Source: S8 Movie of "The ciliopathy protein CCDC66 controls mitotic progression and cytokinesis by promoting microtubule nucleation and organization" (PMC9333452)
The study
The authors examine what CCDC66, a microtubule-associated protein linked to ciliopathies and previously studied in non-dividing cells, does in dividing human cells. They deplete it with siRNA and follow individual cells over time.

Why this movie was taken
It is one of a set of live recordings comparing cells given control siRNA with cells given CCDC66 siRNA. This one shows the CCDC66 siRNA condition. The cells are U2OS (human osteosarcoma) stably expressing mCherry-H2B, a histone fusion that marks chromosomes and nuclei (red). A dim grey signal is also visible around the nuclei; the paper does not say what it is, and it may be transmitted light. Single panel, confocal, 20× objective, starting about 48 h after transfection. One image every 6 min; the caption gives 16 h of imaging and the main text 12 h, but this file has 72 frames (about 7 h at that interval), so it is probably an excerpt. No clock is visible in the frames seen. The caption gives a 5 µm scale bar.

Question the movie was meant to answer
How does a cell treated with CCDC66 siRNA proceed through division, and what becomes of it afterwards?

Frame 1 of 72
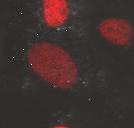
These are U2OS osteosarcoma cells about two days into CCDC66 depletion, and the ones in view are still in interphase. mCherry-H2B is built into nucleosomes, so it reports where the DNA is and how tightly it is packed. Spindle microtubules, centrosomes and the cell cortex are unlabelled and must be inferred from how chromosomes behave.

In a normal division, chromatin condenses, the nuclear envelope breaks down, and microtubules from two spindle poles capture the kinetochores and align the chromosomes. Once every kinetochore is attached, the spindle checkpoint releases the anaphase-promoting complex, sister chromatids separate, and the cell divides in two. If CCDC66 helps organise mitotic microtubules, its loss could slow alignment, cause segregation errors, or impair cytokinesis or survival; which of these happens is what the movie tests.

The central cell keeps its chromatin decondensed within a large, smooth-edged oval nucleus, with no condensed threads or metaphase plate. Its neighbour's nucleus is similarly smooth, with a small dark spot that is probably a nucleolus, which fits interphase. The brighter nucleus above probably reflects higher H2B expression or more compact chromatin; one frame cannot separate these. The central nucleus's size might suggest G2, but U2OS ploidy varies, so that is a guess.

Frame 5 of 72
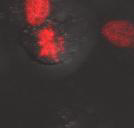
The central cell has entered mitosis and is now in prometaphase, gathering its chromosomes toward a plate. Its H2B-marked chromatin was still a smooth oval at frame 2, but by frame 3 it is a brighter mass with ragged projections, so the chromosomes have condensed and the nuclear envelope has probably broken down. The cell has rounded up too, as the curved edge now around the chromosomes shows; this favours transmitted light as the grey signal. That is abrupt for one 6-min step, so the true interval may be longer.

Over frames 4 and 5 most chromosomes draw into a narrow, dense bar, implying that spindle microtubules can capture and move them. A fainter group still lies to one side, probably not yet aligned. Such stragglers are normal in early prometaphase, so only their persistence would suggest a CCDC66 defect. The neighbours remain in interphase, and the earlier G2 guess for this cell now looks right.

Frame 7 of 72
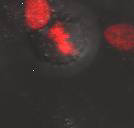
The cell has brought almost all its chromosomes into one plate and is approaching metaphase, though alignment was not a steady tightening. The H2B-marked mass first broadened and loosened at frame 6, then became a narrow bar again by frame 7. Chromosomes may have oscillated before settling, or the plate may have tipped and been seen partly face-on; a single optical plane cannot tell these apart.

The plate has also turned obliquely and shifted sideways, while the interphase neighbours barely moved, so stage drift does not explain it. The rounded cell's outline moved the same way by roughly half as much, so part of this is the whole cell rocking, as weakly attached mitotic cells can. The rest, and the turn, could be the spindle itself: in other cells, dynein at the cortex pulls on astral microtubules to rotate and centre it, but that pull is only a guess here.

The side group from frame 5 is no longer distinct, so it has either joined the plate or left focus. The plate is still lumpy, with faint signal at one end, and its sisters have not separated. About 24 min after condensation, at the stated interval, this is not yet a clear delay.

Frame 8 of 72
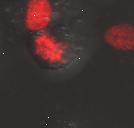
The cell has not held the tight plate it formed at frame 7. Its chromosomes now occupy a broader, uneven mass with ragged edges, and weak H2B signal extends from it toward the cell interior. This repeats the loosening seen at frame 6, so the spindle is probably still rotating or tipping, or some chromosomes are losing alignment. A tilted plate seen partly face-on would look much the same in one optical plane. Early anaphase is less likely, because no clear gap divides the mass into two sister sets.

The chromatin has also swung back toward one side of the rounded cell while the neighbouring nuclei barely shifted. The cell's own outline moved the same way by about half that distance, so the rounded cell is rocking between its neighbours and the spindle's own movement inside it is smaller than it looks. Uneven pulling on astral microtubules could supply the remainder, and CCDC66 loss might contribute, but spindles also move in normal prometaphase. At about 30 min after condensation, a mitotic delay is still unproven.

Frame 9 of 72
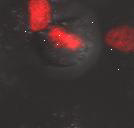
The cell has gathered its chromosomes back into a compact, oblique bar, so it is again at or close to metaphase. The ragged edges and much of the inward-spreading H2B signal of frame 8 are gone. The chromatin has now loosened and tightened twice, recovering within one interval each time, which makes a rocking or tipping spindle somewhat more likely than repeated loss of chromosome attachment. One optical plane still cannot settle this.

The plate has also swung away from the side of the rounded cell and back toward its middle, while the neighbouring nuclei stayed nearly in place. The cell outline followed by about half that distance, so whole-cell rocking and movement of the spindle within the cell both contribute. Shifting cortical pulls on astral microtubules could drive the second part; whether CCDC66 loss matters is a guess.

The slight two-lobed shape runs along the plate's length, so it is not sister separation. About 36 min after condensation, anaphase has not visibly begun, but a delay remains unproven.

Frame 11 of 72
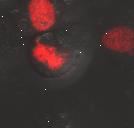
The cell still has not entered anaphase, and its plate has come apart again. At frame 10 the bar was ragged, with a short arm of H2B-marked chromatin projecting from one end. By frame 11 most of the chromatin is back in a thick two-lobed mass, with weaker signal on that same side. A tipped plate explains a discrete arm less easily than general broadening, so I now lean less toward pure spindle rocking: some chromosomes may be failing to stay aligned. Such chromosomes would probably keep the spindle checkpoint active and hold off sister separation.

Between frames 10 and 11 the chromatin moved away from the upper neighbour's nucleus, and the cell's curved edge shifted the same way by more than half as much, so much of this is again the whole rounded cell moving. At about 48 min after condensation, a delay is plausible: in a control-siRNA cell from this study, the chromosomes were already in two separate daughters four frames (about 24 min) after condensation was first seen. One control cell gives only a rough yardstick.

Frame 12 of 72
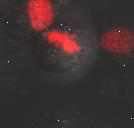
The cell is still held before anaphase, about 54 min after condensation, and has drawn its chromosomes into a longer, narrower oblique bar. This is the third recovery from a loosened state, so the spindle can evidently still gather most chromosomes. The bar is not clean, however: a small H2B-marked projection remains on the face toward the upper neighbour, and weaker signal fringes the opposite face. These could be chromosomes not yet aligned, or parts of a tilted plate. No gap divides the mass into two sister sets.

The plate has also crossed the cell toward the upper neighbour. The rounded cell's lower edge shifted the same way but less far, so whole-cell movement explains only part of this, and the spindle itself probably moved too. Uneven cortical pulling on astral microtubules is a likely cause. Checkpoint signalling from a few poorly attached kinetochores would explain the continued wait, but neither is visible here.

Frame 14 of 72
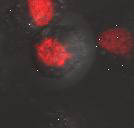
The cell is still in mitosis, and its spindle has probably tipped so that the plate is now seen nearly face-on. At frame 13 the narrow bar opened into a broad mass with a dark hole, and by frame 14 the H2B-marked chromatin forms a wide, ragged-edged disc, dimmer near its middle. In other human cells, chromosomes often ring the central spindle microtubules, so a plate viewed down the spindle axis looks like a rosette with a hollow centre. The dimmer signal also fits looking through the plate's thin dimension.

This revives spindle tipping as a main cause of the repeated loosening, so my frame 11 lean toward misalignment was too strong. A small projection facing the cell interior could still be an unaligned chromosome, and a spindle collapsing to one pole could also give a ring. A return to a narrow bar would argue against collapse.

The chromatin has moved away from the upper neighbour, but the rounded cell shifted the same way by about half as much, so the cell is still rocking as a whole. A rocking cell would tip its plate along with it, without any change in chromosome attachment. No sister separation is visible about 66 min after condensation.

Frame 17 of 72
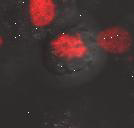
The cell remains in mitosis without sister separation, and its spindle is probably still bipolar. The broad disc of frame 14 narrowed into a thick oblique bar at frames 15 and 16, the return I said would argue against collapse to one pole. That evidence is moderate, because the bar stayed wider than at frame 12 and had a notched, ragged edge at frame 15.

By frame 17 the H2B-marked mass is broad again, with uneven edges, dim patches inside, and a long axis turned relative to the bar. A rotating, tipping plate fits this well, but a few loosely aligned chromosomes could add to the raggedness, and both may be happening.

The chromatin has moved toward the dimmer neighbour since frame 14, and the rounded cell's outline moved the same way by about half as much, so whole-cell movement and displacement within the cell both contribute. About 84 min after condensation, the cell has spent over three times as long before anaphase as a control-siRNA cell from this study took to divide, so a prolonged checkpoint arrest is increasingly plausible. Attributing it to CCDC66 loss needs more than one cell of each kind.

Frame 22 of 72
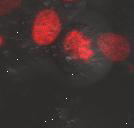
The cell is still arrested before anaphase, about 114 min after condensation, and its chromosomes have now stayed dispersed for much longer than before. Earlier loosenings usually recovered within a frame or two, but from frame 17 to 21 the H2B-marked chromatin remained a broad, ragged mass without re-forming a narrow bar. Brief rocking explains this less well. The spindle may have settled with its plate tipped toward the viewer, or the chromosomes may no longer be held in a tight plate; one optical plane cannot separate these.

At frame 22 the mass narrows, and denser chromatin lies along the side facing the dimmer neighbour, with weaker signal on the other side. This could be a plate turning back toward edge-on. No gap marks sister separation.

The cell stays rounded and the chromatin condensed, so it has not slipped out of mitosis. Sustained checkpoint signalling is the likely reason. The upper neighbour, still in interphase, has moved closer, probably by migration.

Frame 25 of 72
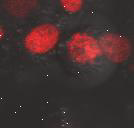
The cell remains arrested before anaphase, about 132 min after condensation, and has again failed to keep a tight chromosome band. The turn toward edge-on that I suggested at frame 22 went one step further at frame 23, when a dense band of H2B-marked chromatin lay along the side facing the dimmer neighbour with weaker, streaky signal behind it. It did not last: by frame 24 the chromatin had spread into a rounder, ragged mass, and at frame 25 it surrounds a dim centre.

This hollow resembles the rosette of frame 14, so a plate tipped toward the viewer still fits. The ring is uneven, though, with denser chromatin staying on the side facing the dimmer neighbour. A partly tilted plate could cause this, but so could chromosomes clustering unevenly on a disorganised spindle. The brief band at frames 22 and 23 suggests that spindle microtubules can still order some chromosomes, while the lack of any full narrow bar since about frame 16 keeps collapse to one pole open.

The chromatin is still condensed and the cell still round, so checkpoint signalling probably persists. The upper neighbour's smooth nucleus moved and turned, as expected of a migrating interphase cell.

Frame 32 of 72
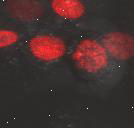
The cell is still arrested before anaphase, about 174 min after condensation, and its chromosomes are now spread more evenly than at frame 25. The hollow ring filled in by frames 26 and 27, and the H2B-marked chromatin has since stayed a broad, granular disc with no narrow bar. The denser side facing the dimmer neighbour has faded, and by frame 32 a small dense clump lies on the opposite side, so the earlier unevenness was not a fixed feature.

A plate held face-on could still look like this, but roughly 90 min without an edge-on view makes scattered chromosomes on a weakened or collapsed spindle more plausible. Loss of sister cohesion, known from other prolonged arrests, could contribute, but that is a guess.

The dimmer, somewhat smoother disc at frame 32 raises the possibility of early decondensation and mitotic slippage. Its grainy texture and the still-rounded cell argue against that for now. The neighbours remain in interphase and are migrating.

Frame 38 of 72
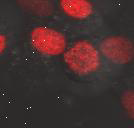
The cell is still arrested before anaphase, about 210 min after condensation, and its chromosomes keep rearranging without re-forming a narrow plate. By frame 34 the H2B-marked disc had become jagged, with a projection toward the bright neighbour and a denser clump on the opposite side. Condensed chromosomes behave this way but a re-forming nucleus would not, so the early slippage I raised at frame 32 was probably not under way. Remaining microtubule attachments may still be moving chromosomes, though tumbling of a tilted plate could look similar.

The edge was ragged again at frame 37, and by frame 38 the chromatin is a rounder, evenly grainy disc. One such frame is within the earlier fluctuation, so it does not show mitotic exit. The curved cell edge is fainter but persists, with the chromatin lying close to one side. Continued checkpoint signalling from poorly attached kinetochores remains the likeliest explanation. The neighbours stay in interphase and shift position, so the arrest is not shared by every cell in view.

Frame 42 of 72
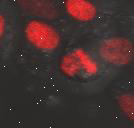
The cell has sorted its chromosomes into two unequal groups, about 234 min after condensation. From the even disc of frame 38, a dense patch of H2B-marked chromatin appeared at frame 39 on the side facing the dimmer neighbour, brightened at frame 40, and lengthened into a bar by frames 41 and 42. A dimmer, grainy mass stays on the opposite side, joined to the bar at one end, with a notch opening between them at the other.

Microtubules are probably still aligning some chromosomes while the rest remain scattered. The bar makes a stable collapse to one pole less likely, and a single flat, face-on plate fits this geometry poorly. A bent plate on a multipolar spindle could look similar.

Uneven anaphase, with sister sets viewed at different angles, is also possible. The gradual build-up and remaining connection argue against clean separation, but a widening notch would favour it. The cell's curved edge shows no clear cleavage furrow.

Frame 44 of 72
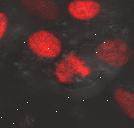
The cell has not pulled its two chromosome groups apart, so the uneven anaphase I raised at frame 42 now looks less likely. The notch between them narrowed instead of widening, and the H2B-marked bar still joins the grainy mass at the end near the bright neighbour. By frame 44 the bar is also broader and less distinct there, while its opposite tip stays dense. No cleavage furrow is visible, and the curved cell edge persists. Partial alignment on a distorted or multipolar spindle remains the better explanation, probably with the checkpoint still active about 246 min after condensation.

At frame 44 the chromatin looks smoother and its two groups less contrasting. That could be early decondensation as the cell slips out of mitosis without segregating, but one frame of tilting or focus change would look the same. A smooth, lobed nucleus and a spreading cell would support slippage. The bright neighbour, still in interphase, has moved closer.

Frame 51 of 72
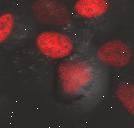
The cell's long arrest has given way to rapid changes in shape, which probably mark a failed attempt to divide, though death is still possible. At frame 45 the H2B-marked chromatin split into dense lumps, so the smoothing at frame 44 was not lasting decondensation. By frame 46 it was drawn into a bent chain, clearly longer than before, reaching toward the dimmer neighbour; the cell body lengthened the same way.

At frames 48 and 49 a dark boundary separated a large, smoother mass from a smaller one beside the dimmer neighbour. At frame 50 the masses were joined, with the larger share now on the neighbour's side, and by frame 51 there was a single blurred mass. Elongation, then a constriction within about 18 min, then rejoining is the order expected if a cleavage furrow forms and regresses. Another CCDC66-depleted cell from this study also separated two sister masses that soon came back together. Here the masses were unequal and changed sides, so orderly sister segregation is unlikely; unstable actomyosin contraction, or apoptotic blebbing, could also squeeze chromatin between lobes of one cell.

The neighbouring nuclei stay sharp, so this cell has probably lifted out of focus, and its dimming alone cannot show decondensation. About 288 min after condensation, fragmentation into compact bodies would indicate apoptosis; spreading with smooth nuclei would indicate failed cytokinesis or slippage.

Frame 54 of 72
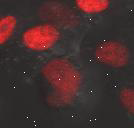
The cell now appears to be leaving mitosis as one cell, with its chromatin re-forming a large, lobed nucleus instead of two separate daughter nuclei. At frame 52 the H2B-marked mass was still compact inside a single, sharply outlined round cell, so the constriction of frames 48 and 49 did not persist. By frame 53 it had lengthened and grown a fainter lobe, and by frame 54 it is larger, dimmer and smoother, with a deep notch between two joined lobes. Expansion with dimming fits decondensation, and the rounded outline has nearly faded, so the cell is probably flattening back onto the substrate.

No compact fragments have appeared, so the apoptosis I considered at frame 51 is now less likely. Two routes remain: slippage without segregation, or a furrow that regressed after attempted division, which the boundary at frames 48 and 49 favours. The lobes could also be two overlapping nuclei. Either way, about 306 min after condensation, the cell has probably kept its replicated genome and become tetraploid-like, though DNA content is not measured here.

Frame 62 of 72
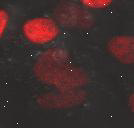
The cell has settled back into interphase without dividing in view, and its chromatin is still decondensing inside a large, misshapen nucleus. From frame 54 to about frame 58 the H2B-marked lobes expanded and dimmed, then changed more slowly. Neighbouring nuclei kept their brightness, so bleaching does not explain this; the same histone is probably spread through a larger volume as the nucleus re-forms and imports protein. The rounded outline has not returned, and no compact fragments have appeared about 354 min after condensation, so the cell has survived so far.

The smaller lobe has lengthened, and by frames 61 and 62 a second indentation faces the first, leaving a waist between two unequal parts. This could be one lobed nucleus, as expected if a nuclear envelope enclosed scattered chromosomes after slippage, or two touching nuclei left by a regressed furrow. The waist is not clearly brighter, giving little support for extensive overlap. Either outcome probably leaves one cell with a doubled, possibly unevenly partitioned genome.

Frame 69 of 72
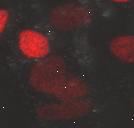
The cell has stayed in interphase without dividing or dying, and its abnormal nuclear shape now looks like a stable result of the failed mitosis. About 396 min after condensation began and roughly 90 min after the cell began leaving mitosis, the H2B-marked chromatin is still smooth and dim, with no compact fragments, and the cell has not rounded up again. Decondensation has largely levelled off.

The two unequal parts drift and turn slightly but keep their relative positions, so they most likely share one cytoplasm. The waist between them has stayed filled with chromatin about as bright as the smaller part, so one deeply lobed nucleus fits at least as well as two touching nuclei; without a nuclear-envelope marker neither is proven. The smaller part holds only about a fifth of the H2B signal, whereas the two daughter nuclei of a control-siRNA cell from this study shared it almost equally. The parts are therefore unlikely to be two normal sister sets. Their combined signal is close to that of the nucleus before mitosis, so no large share of the chromatin appears to have been lost.

The bright neighbour's nucleus turned and moved up against the larger part, probably as that interphase cell migrated. It may press on the larger part, but the lobes were there before it arrived.

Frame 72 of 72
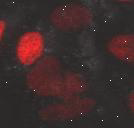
The cell ends the recording in interphase, undivided and alive, with an abnormally lobed nucleus about 108 min after it began leaving mitosis. Its H2B-marked chromatin stays smooth and dim, without compact fragments. The larger part now shows a deeper notch and faint seam, hinting at a third lobe, while weaker signal still bridges the waist. One envelope around scattered chromosomes, or several joined nuclei, would both fit. The seam varies between frames, so it is tentative.

The bright neighbour's nucleus has turned and lengthened along the larger part's edge, probably as two crowded cells accommodate each other.

Overall, this CCDC66 siRNA-treated cell spent about 5 h in mitosis, partly aligned its chromosomes, briefly constricted, and left without forming two visible daughters. A control-siRNA cell from the same study went from condensed chromosomes to two daughters in about four frames, against about fifty here, so the delay is large whatever the exact interval. Unstable spindle attachments and prolonged checkpoint signalling are the likely causes, but this movie reports neither, and one cell cannot establish that CCDC66 loss was responsible. Later arrest, death or re-division remains unseen.

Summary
Mitotic cells condense their chromosomes, align them on spindle microtubules and normally separate sister chromatids once the spindle checkpoint is satisfied. Here mCherry-H2B reports only the chromosomes; spindle and checkpoint activity are inferred. At 6 min per frame, the central cell was in interphase at frames 1–2 and had condensed its chromatin and rounded up by frame 3. It formed a bar-like plate within about 24 min, but the plate repeatedly loosened and recovered until about frame 16 (78 min), while the whole rounded cell also rocked. The chromosomes then stayed in a broad, ragged mass or ring, apart from a brief denser band at frames 22–23, until one set formed a bar beside a grainy mass at frames 39–44 (216–246 min). Prolonged checkpoint signalling, from kinetochores lacking stable attachment, probably held the cell. At frames 45–47 the chromatin was drawn into a chain; at frames 48–49 a boundary divided it into two unequal masses, which rejoined by frames 50–51. By frame 54 (306 min) it was decondensing and the cell flattening. The cell ended alive at frame 72, its dim chromatin in several unequal lobes.

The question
This CCDC66 siRNA-treated cell entered mitosis, aligned its chromosomes unstably for about 4–5 h, and returned to interphase with a misshapen or multi-part nucleus and no two visible daughters. In the study's control-siRNA movie, one cell went from condensed chromosomes to two daughters in four frames, against about fifty here. The 6-min interval may be too short, because a dividing neighbour in another of the study's movies went from a smooth nucleus to separated sisters in three frames; the frame comparison does not depend on it. The movie answers the question partly. Frames 3–44 clearly show a long, disordered mitosis, and frames 54–72 show survival to the end. The exit is less clear: frames 47–51 are blurred, so slippage and failed cytokinesis both remain possible, though the constriction and rejoining favour a failed furrow. The two main parts of the final nucleus hold roughly four-fifths and one-fifth of the H2B signal, and together nearly all of what was there before mitosis, so two equal, tightly apposed daughters are unlikely. One cell, with no rescue, cannot show that CCDC66 loss was the cause, and its later fate is unseen.

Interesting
1. The cell made good plates early (frames 7, 9, 12) but did not keep them. CCDC66 loss might impair attachment maintenance more than initial capture, or the later scattering might reflect cohesion fatigue, which other prolonged metaphase arrests produce (PMC3149067). Confidence is low to moderate, because tipping of the spindle or the whole rocking cell looks similar. Z-stacks with tubulin, centromere and pole markers, in control and rescued cells, would test this.

2. A dense chromosome bar formed beside a scattered group late in the arrest, and a boundary divided the chromatin for two frames (48–49). This could reflect a multipolar spindle, then a furrow that regressed. Confidence is low for the first and moderate for the second. Faster imaging of centrin, tubulin, a membrane marker and RhoA or myosin, with cyclin B1 to time exit, would separate failed cytokinesis from slippage.

3. The final nucleus kept unequal lobes for over an hour, suggesting nuclear assembly around scattered chromosome groups. The shape is fairly certain and the near-constant H2B total fits an undivided genome; the cause and true ploidy are not established. Lamin and membrane imaging, DNA content measurement, and longer tracking with p53/p21 readouts could test its structure and consequences.

